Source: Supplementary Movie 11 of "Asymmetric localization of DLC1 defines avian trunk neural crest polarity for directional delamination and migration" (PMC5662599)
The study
The authors electroporate chick embryo neural tubes, culture explants on fibronectin, and film neural crest cells leaving them. They ask how the small GTPase RHOA, the RhoGAP DLC1 (which can switch RHOA off) and the scaffold protein NEDD9 bear on cell shape, polarity and movement.

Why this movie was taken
It is one of several treatments compared. The cell expresses DN-DLC1 (a truncated DLC1 without its RhoGAP and START domains, used as a dominant negative) together with extra NEDD9. Beads soaked in the chemoattractant SDF-1 are placed near the explant; the arrow marks the SDF-1 direction. The cell carries a single-chain RHOA FRET biosensor. Colour is the FRET/CFP ratio, from 1.0 (purple, low RHOA activity) to 2.0 (red to white, high). 'Back' and 'Front' are the authors' labels. Single panel after a title card, confocal. No clock is visible; related movies use 38 s intervals, unconfirmed here. Scale bar probably 20 µm (from the matching figure; not printed).

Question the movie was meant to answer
With DN-DLC1 and NEDD9 expressed together, how is RHOA activity distributed in the cell over time, and how do its shape and position change relative to SDF-1?

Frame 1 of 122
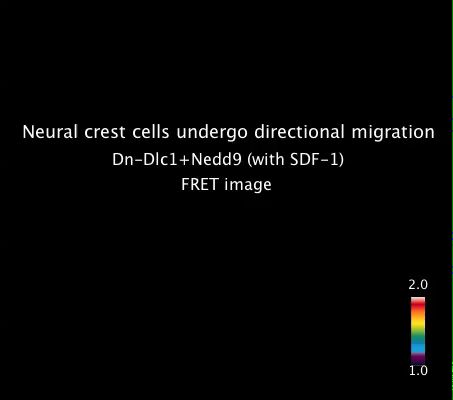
A trunk neural crest cell leaves the neural tube by losing its epithelial contacts, then crawls on fibronectin with a protruding front and a contracting rear. In migrating cells generally, RHOA works through ROCK and myosin II to pull in the rear and release adhesions, and through formins it can also shape actin at the edge, so where it is active matters as much as how much. DLC1 speeds GTP hydrolysis on RHOA and can confine its activity. DN-DLC1 lacks the RhoGAP and START domains, so it presumably competes with native DLC1 for partners or adhesion sites and leaves RHOA poorly restrained. NEDD9 is an adhesion scaffold in the integrin–FAK–Src pathway; adding it tests whether it can restore polarity when DLC1 is impaired, perhaps by helping place or supply DLC1. SDF-1, normally sensed through CXCR4, gives the cell an outside direction to read.

The biosensor's FRET/CFP ratio, scaled from 1.0 to 2.0, will report local RHOA activity. No cell is visible yet: this title card names the treatment and states the authors' conclusion, directional migration. The cell's starting shape, RHOA pattern and position relative to SDF-1 are therefore still unknown, and the conclusion remains to be tested against the frames.

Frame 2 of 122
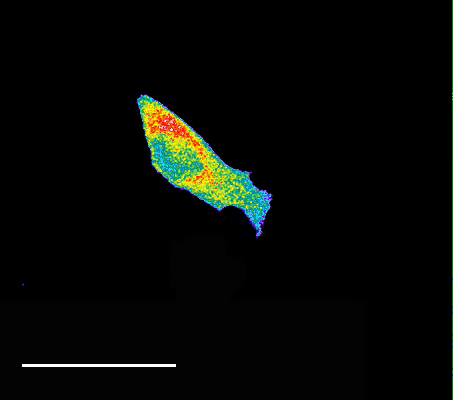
The neural crest cell is already polarised when filming starts, even though DN-DLC1 is present. It is stretched along one axis, with a broad, tapering body at one end and a narrower, forked process at the other. RHOA activity is graded along that axis: the biosensor ratio nears the top of its scale in the broad half, just behind its tip, and falls to the low range in the forked process. Globally unrestrained RHOA would be expected to give a more uniform pattern, so something still confines it, perhaps DLC1 activity rescued by NEDD9.

The low-ratio oval within the broad half is probably the nucleus, where little RHOA cycles, with active RHOA around it. The very low rim may partly reflect weak signal in thin cytoplasm.

The broad end could be a contractile rear and the forked process a protruding front, or the process could be a tail still held by adhesions. With no SDF-1 arrow or front label yet, only movement will decide.

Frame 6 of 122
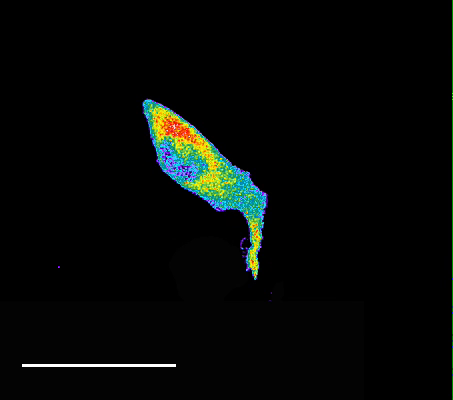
The neural crest cell is pushing out a new process at its narrow end, which favours this end as the front. The process tip advances outward in every frame, by roughly 5 µm in total if the scale bar is 20 µm, while the body shifts only slightly. A tail held by adhesions would instead lengthen by the body pulling away from a fixed tip, so that reading now looks unlikely. The opposite tip moves in by only about 1 µm, so protrusion is outpacing rear retraction and the cell is elongating.

RHOA stays highest in the broad half throughout, consistent with a standing contractile zone there. The process extends at mostly low RHOA activity, and only in the latest frame does the ratio rise along much of its length. This could be a RHOA pulse supporting actin through formins or starting local contraction, but ratio noise in thin cytoplasm could also contribute. Whether it persists or precedes retraction will help distinguish these.

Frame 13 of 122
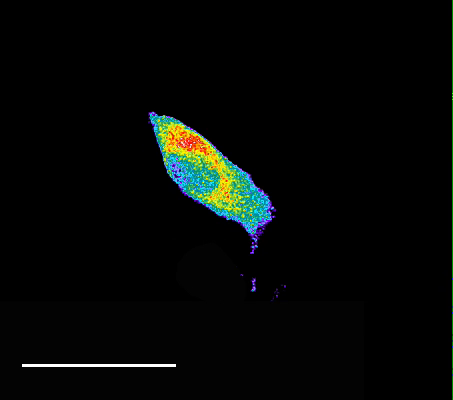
The neural crest cell empties its thin process yet still moves in that direction. The process tip first gains about 1.3 µm more (assuming a 20 µm bar), then holds nearly still. The high biosensor ratio along the process drops first near its base, lingering for a few frames toward the tip. The shaft then narrows to a broken-looking thread, so the cytoplasm has probably drained back while the tip stays stuck to fibronectin; gaps may simply be signal too weak to map. Brief RHOA activity before the collapse fits local contraction, and the small round bulges beside it, one lying free of the process, could be blebs, but neither is proven. This process was therefore a transient extension, not a stable leading edge.

The body's blunt, low-RHOA front broadens and advances about 2 µm. The rear tip creeps in by only about half a micron until the last frame, then jumps inward over a micron, leaving a narrow point, as if an adhesion had let go. The high-RHOA zone stays behind the nucleus and travels about 2 µm with the body, consistent with rear contraction driving that release.

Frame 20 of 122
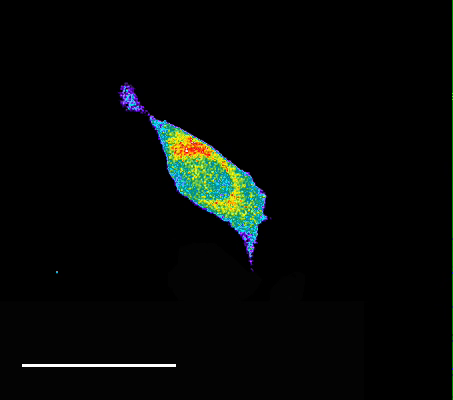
The neural crest cell finishes pulling in its rear, then extends from both ends. The rear tip moves inward by about another micron in the first frame (assuming a 20 µm bar). A low-RHOA process then emerges from that same pointed tip: a faint thread, then within two frames a knob on a thin stalk about 4 µm long, which grows more slowly and widens afterward. Its timing and its path, back across the ground just vacated, fit cytoplasm refilling a thin fibre left behind by the retracting rear, perhaps squeezed there by contraction of the body. It ends about 2.5 µm beyond the tip's farthest earlier position, however, so active actin-driven protrusion remains possible.

At the opposite end, cytoplasm refills the base of the collapsed process into a tapered spike, while the blunt edge beside it pulls in by about a micron. After the first frame the body makes little net progress.

The strongest RHOA activity stays between the nucleus and the new process, without spreading into it. High RHOA nearby therefore does not prevent a process from filling there. This need not mean that polarity has reversed: the authors' control cell also carries a thin, low-RHOA tail behind its high-RHOA zone.

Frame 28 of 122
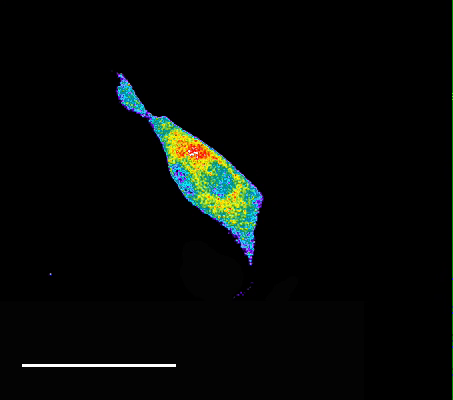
The neural crest cell consolidates the process beyond its high-RHOA zone while its body stays almost in place. The knob becomes a tapered, fuller process, reaching about 1.5–2 µm farther (assuming a 20 µm bar). Its biosensor ratio rises from very low to low-to-middle values, partly perhaps because thicker cytoplasm gives better signal. Sustained growth makes a passive tail less likely, though it doesn't prove this end leads.

The opposite spike fills along the old thread and empties again: a knob with a higher ratio carries its end more than 3 µm outward for two consecutive frames, then is gone in the next, leaving only fragments on that path. The edge beside it straightens between two corners, suggesting tension between adhesions.

The strongest RHOA activity remains between nucleus and growing process, so contractility there probably holds the body taut rather than moving it. The broad low-ratio oval resolves into two areas: a rounder one farther forward, probably the nucleus, and a patch on the flank that deepens again after fading, with a band of higher activity between them. The patch was part of the low-ratio region seen earlier rather than a new site; it could be local RHOA inactivation or thin cytoplasm, and no protrusion emerges there.

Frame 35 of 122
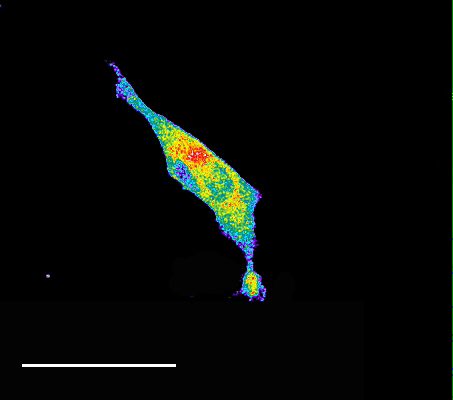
The neural crest cell repeatedly fills a thin process at the end opposite its strongest RHOA activity. Cytoplasm appears along the hooked process, drops back to a fine thread, fills it again, then gathers as a knob nearly 5 µm beyond the earlier spike tip (assuming a 20 µm bar). Because faint fragments already marked that path, the old process probably stayed attached as a tether too thin to map. A flat blacked-out area with a straight edge cuts the signal off there, and another patch borders the hook, so the true tip, and anything it touches, may be hidden.

The knob's biosensor ratio is middle to high, above its stalk. Active RHOA could be contracting it locally or supporting actin there, but one frame cannot separate these.

At the other end, the neck thickens while the distal process thins and gains a flickering, low-ratio thread. The flank beside the low-ratio patch pulls inward, slimming the body. RHOA remains highest between nucleus and that process, yet the body barely moves: the cell is being stretched between two attached ends, with neither clearly gaining on the other.

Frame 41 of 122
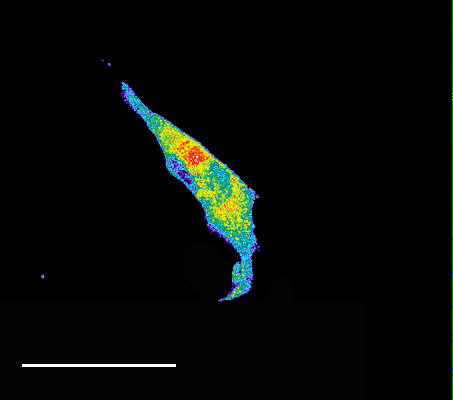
The neural crest cell reconnects its distal knob to the body, turning a thread into a continuous process. The knob first slides about 1.5–2 µm along the hook (assuming a 20 µm bar) while its neck thins almost to nothing. In the last two frames cytoplasm fills the neck to about 1.5 µm wide. The side lobe that appears has a straight outer edge where a blacked-out area begins, so it may be cut off or belong partly to a hidden neighbour. The distal part keeps a middle-to-high biosensor ratio without pulling back, even in the first frame after the neck refills, then falls to low-to-middle values in the next. Local RHOA activity there therefore does not simply signal retraction, although dilution by inflowing cytoplasm could explain the later drop.

The flank nearest this process spreads outward by over a micron. At the opposite end, the process's distal thread thins and its continuous part shortens, with specks left beyond, suggesting drainage while a fine tether stays attached.

The strongest RHOA activity stays beside that shrinking end, and the body barely moves. Contraction there may be pushing cytoplasm toward the filling process, tipping the balance toward it as front, but earlier reversals make this tentative.

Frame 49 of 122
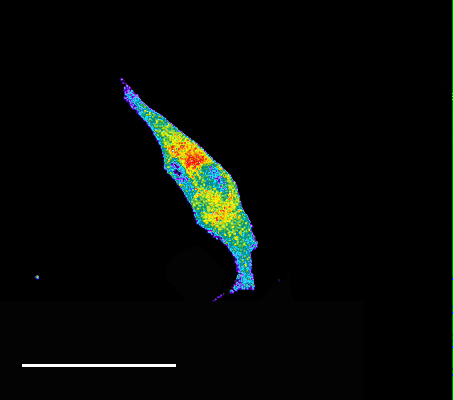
The neural crest cell builds a sturdier process at the end opposite its strongest RHOA activity while dropping finer attachments. The reconnected neck narrows by nearly half in the next frame, to about 0.9 µm (assuming a 20 µm bar), then refills. It thickens to about 2 µm and ends in a flared foot with two corners, probably adhesion points. Its distal hook drains to a thread; brief high-ratio knobs appear there before this, which fits local contraction but could be noise in thin cytoplasm. A scrap of signal with a straight cut edge shows beside the process in one frame, so a neighbouring cell is probably hidden under the blacked-out area there and may be touching this front.

The small spike on the body's flank disappears midway, and that edge then pulls in by roughly 2 µm and rounds smoothly, as if an adhesion let go under tension. The opposite flank moves out by over a micron, so the front half of the body shifts sideways and settles behind the foot. At the other end the outermost tether signal recedes about 3 µm, flickering as it does, yet the main process hardly shortens.

RHOA still peaks behind the nucleus, with a weaker zone ahead of it. This modestly strengthens the foot end as front, but the body has barely advanced.

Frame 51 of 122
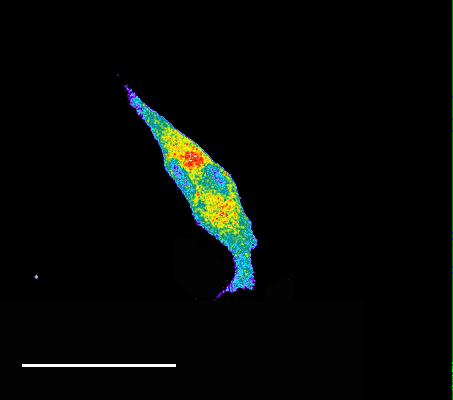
The neural crest cell holds both of its ends in place, with no clear advance or release. Its foot keeps its corners, and the thread leading from it becomes a little more continuous, but it gains no ground. In the opposite process, beyond the strongest RHOA zone, only the thin outer signal changes: it recedes by about 1 µm in the final step (assuming a 20 µm bar), with a speck left farther out. The thicker part of that process moves in by no more than about a quarter of a micron. Since signal in this thread has come and gone by larger amounts between single frames, this does not establish drainage or a release of the rear; the speck fits a tether that is still attached.

The nucleus and body stay put, so the cell remains stretched between its two attached ends.

RHOA keeps both zones, strongest behind the nucleus and weaker ahead of it; small shifts within them are no larger than frame-to-frame flicker. Contractility behind the nucleus is therefore not, over these steps, enough to bring the tail in.

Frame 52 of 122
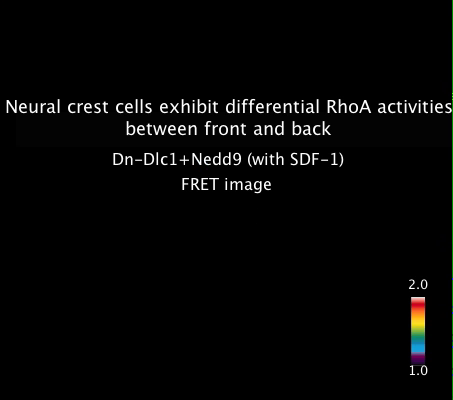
The neural crest cell is out of view behind a second title card, so nothing can be said about its behaviour over this step. The card states the authors' conclusion that RHOA activity differs between front and back, and its ratio scale gives approximate values to the last view of the cell. The zone behind the nucleus reached about 1.8–2.0, the zone ahead of it about 1.6, and both end processes only about 1.2–1.4.

So far the cell supports an asymmetry, but not a simple high-back, low-front gradient: RHOA is active in two central zones of unequal strength and low at both ends. That would fit contraction concentrated in the body, with RHOA kept low in the extensions, possibly through residual DLC1 helped by NEDD9. A control cell or DN-DLC1 alone would be needed to credit NEDD9.

The next sequence may replay this same cell with labels; if so, it would not be independent evidence.

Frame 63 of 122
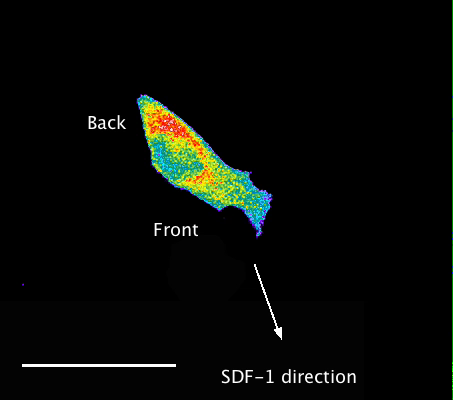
The neural crest cell is polarised roughly toward SDF-1, with its strongest RHOA activity at the end facing away. The authors' labels make the broad end the back and the forked, low-RHOA process the front. The line from rear tip to the longer prong lies about 20° off the SDF-1 arrow and the body's own long axis about 30° off it; that prong points almost along it. The biosensor ratio reaches about 1.8–2.0 between the rear tip and the probable nucleus, continues as a band along one flank to a weaker zone ahead of the nucleus, then falls to about 1.2–1.4 in the process. Such a pattern would favour contraction behind and protrusion ahead.

This is the opening image of the same cell with labels added, not a second example or a new response, so it adds direction but no independent evidence. By these labels, the process that grew beyond the high-RHOA zone extended away from SDF-1, from the back. Alignment alone does not show migration.

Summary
A neural crest cell moves by extending and anchoring a front while RHOA-driven actomyosin tension, known from other work, pulls in the rear. Frame numbers are the only clock; the 50 cell images at 38 s would span about 31 min, the length stated for related movies. Distances assume a 20 µm bar. At frame 2 the cell is already polarised, with RHOA highest behind the probable nucleus. By frame 6 it extends a process, which drains by frame 13; the rear tip jumps inward at frames 13–14. From frame 15 a process refills or grows from the rear. By frame 35 the cell is stretched between attached ends, with a knob on the front thread. By frame 49 the front is a sturdier foot, and both ends still hold at frame 51.

The body centre moves about 3.6 µm along the SDF-1 arrow, most of it (about 2.6 µm) by frame 15, around the rear release. Afterwards the cell mainly stretches, from about 24 to 32 µm. This is advance with incomplete rear release. Frame 63 is the labelled opening image, and frames 74–122 repeat frames 3–51.

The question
Partly. RHOA activity stays asymmetric throughout: highest behind the nucleus (about 1.8–2.0), weaker ahead of it (about 1.6) and mostly low in both end processes, so it is not a simple back-to-front gradient (frames 13, 35, 49). The body's long axis turns from about 30° to about 15° off the SDF-1 arrow, the front gains about 6 µm, the strongest RHOA zone shifts about 5 µm the same way, and the rear process grows away (frames 2, 35, 49). The authors' DN-DLC1-only cell is rounder and has no lasting high-RHOA back, but its centre also moves about 4 µm; their control cell's RHOA zone travels about 12 µm toward SDF-1 (if bars and intervals match). So this cell differs from DN-DLC1 alone in shape and RHOA pattern more than in distance, and advances less than the control. One cell per treatment, without a no-SDF-1 control, cannot show that NEDD9 restored polarity or that SDF-1 guided it. Blacked-out patches beside and beyond the front also hide its true tip and probably a neighbour (frames 35, 47). In other neural crest, cell contact sets protrusion polarity and SDF-1 mainly stabilises it [PMC2913244], so contact could contribute here.

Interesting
1. The back regains a long process soon after its release, across the ground it had vacated and then beyond (frames 14–35). Body contraction may push cytoplasm into a fibre left behind, or residual DLC1 loss may permit a second front. The control cell has a tail too, so this is not clearly a defect. NEDD9 stabilises adhesions in fibroblasts [PMC3324407], so extra NEDD9 may slow rear release. Film F-actin, myosin and paxillin with and without a low dose of ROCK inhibitor.

2. The front process drains and refills along the same thread, and its knob reaches middle-to-high RHOA activity without immediately retracting (frames 21–22, 35–40, 45–47). Retained adhesions could preserve a path for the next protrusion. I am moderately sure of reuse, less sure of the RHOA rise, in thin cytoplasm next to hidden signal. Image tagged paxillin and membrane alongside a non-responsive biosensor, without blacking out neighbours.

3. The low-ratio oval separates into a patch that stays at the flank and a rounder area, probably the nucleus, that lies about 5 µm farther forward by frame 24, a larger shift than the body's. RHOA-driven tension may move the nucleus, and the patch may be an organelle, thin cytoplasm or local inactivation. Confidence is low, since neither is labelled. Use nuclear and organelle markers, and photoactivatable RHOA control.

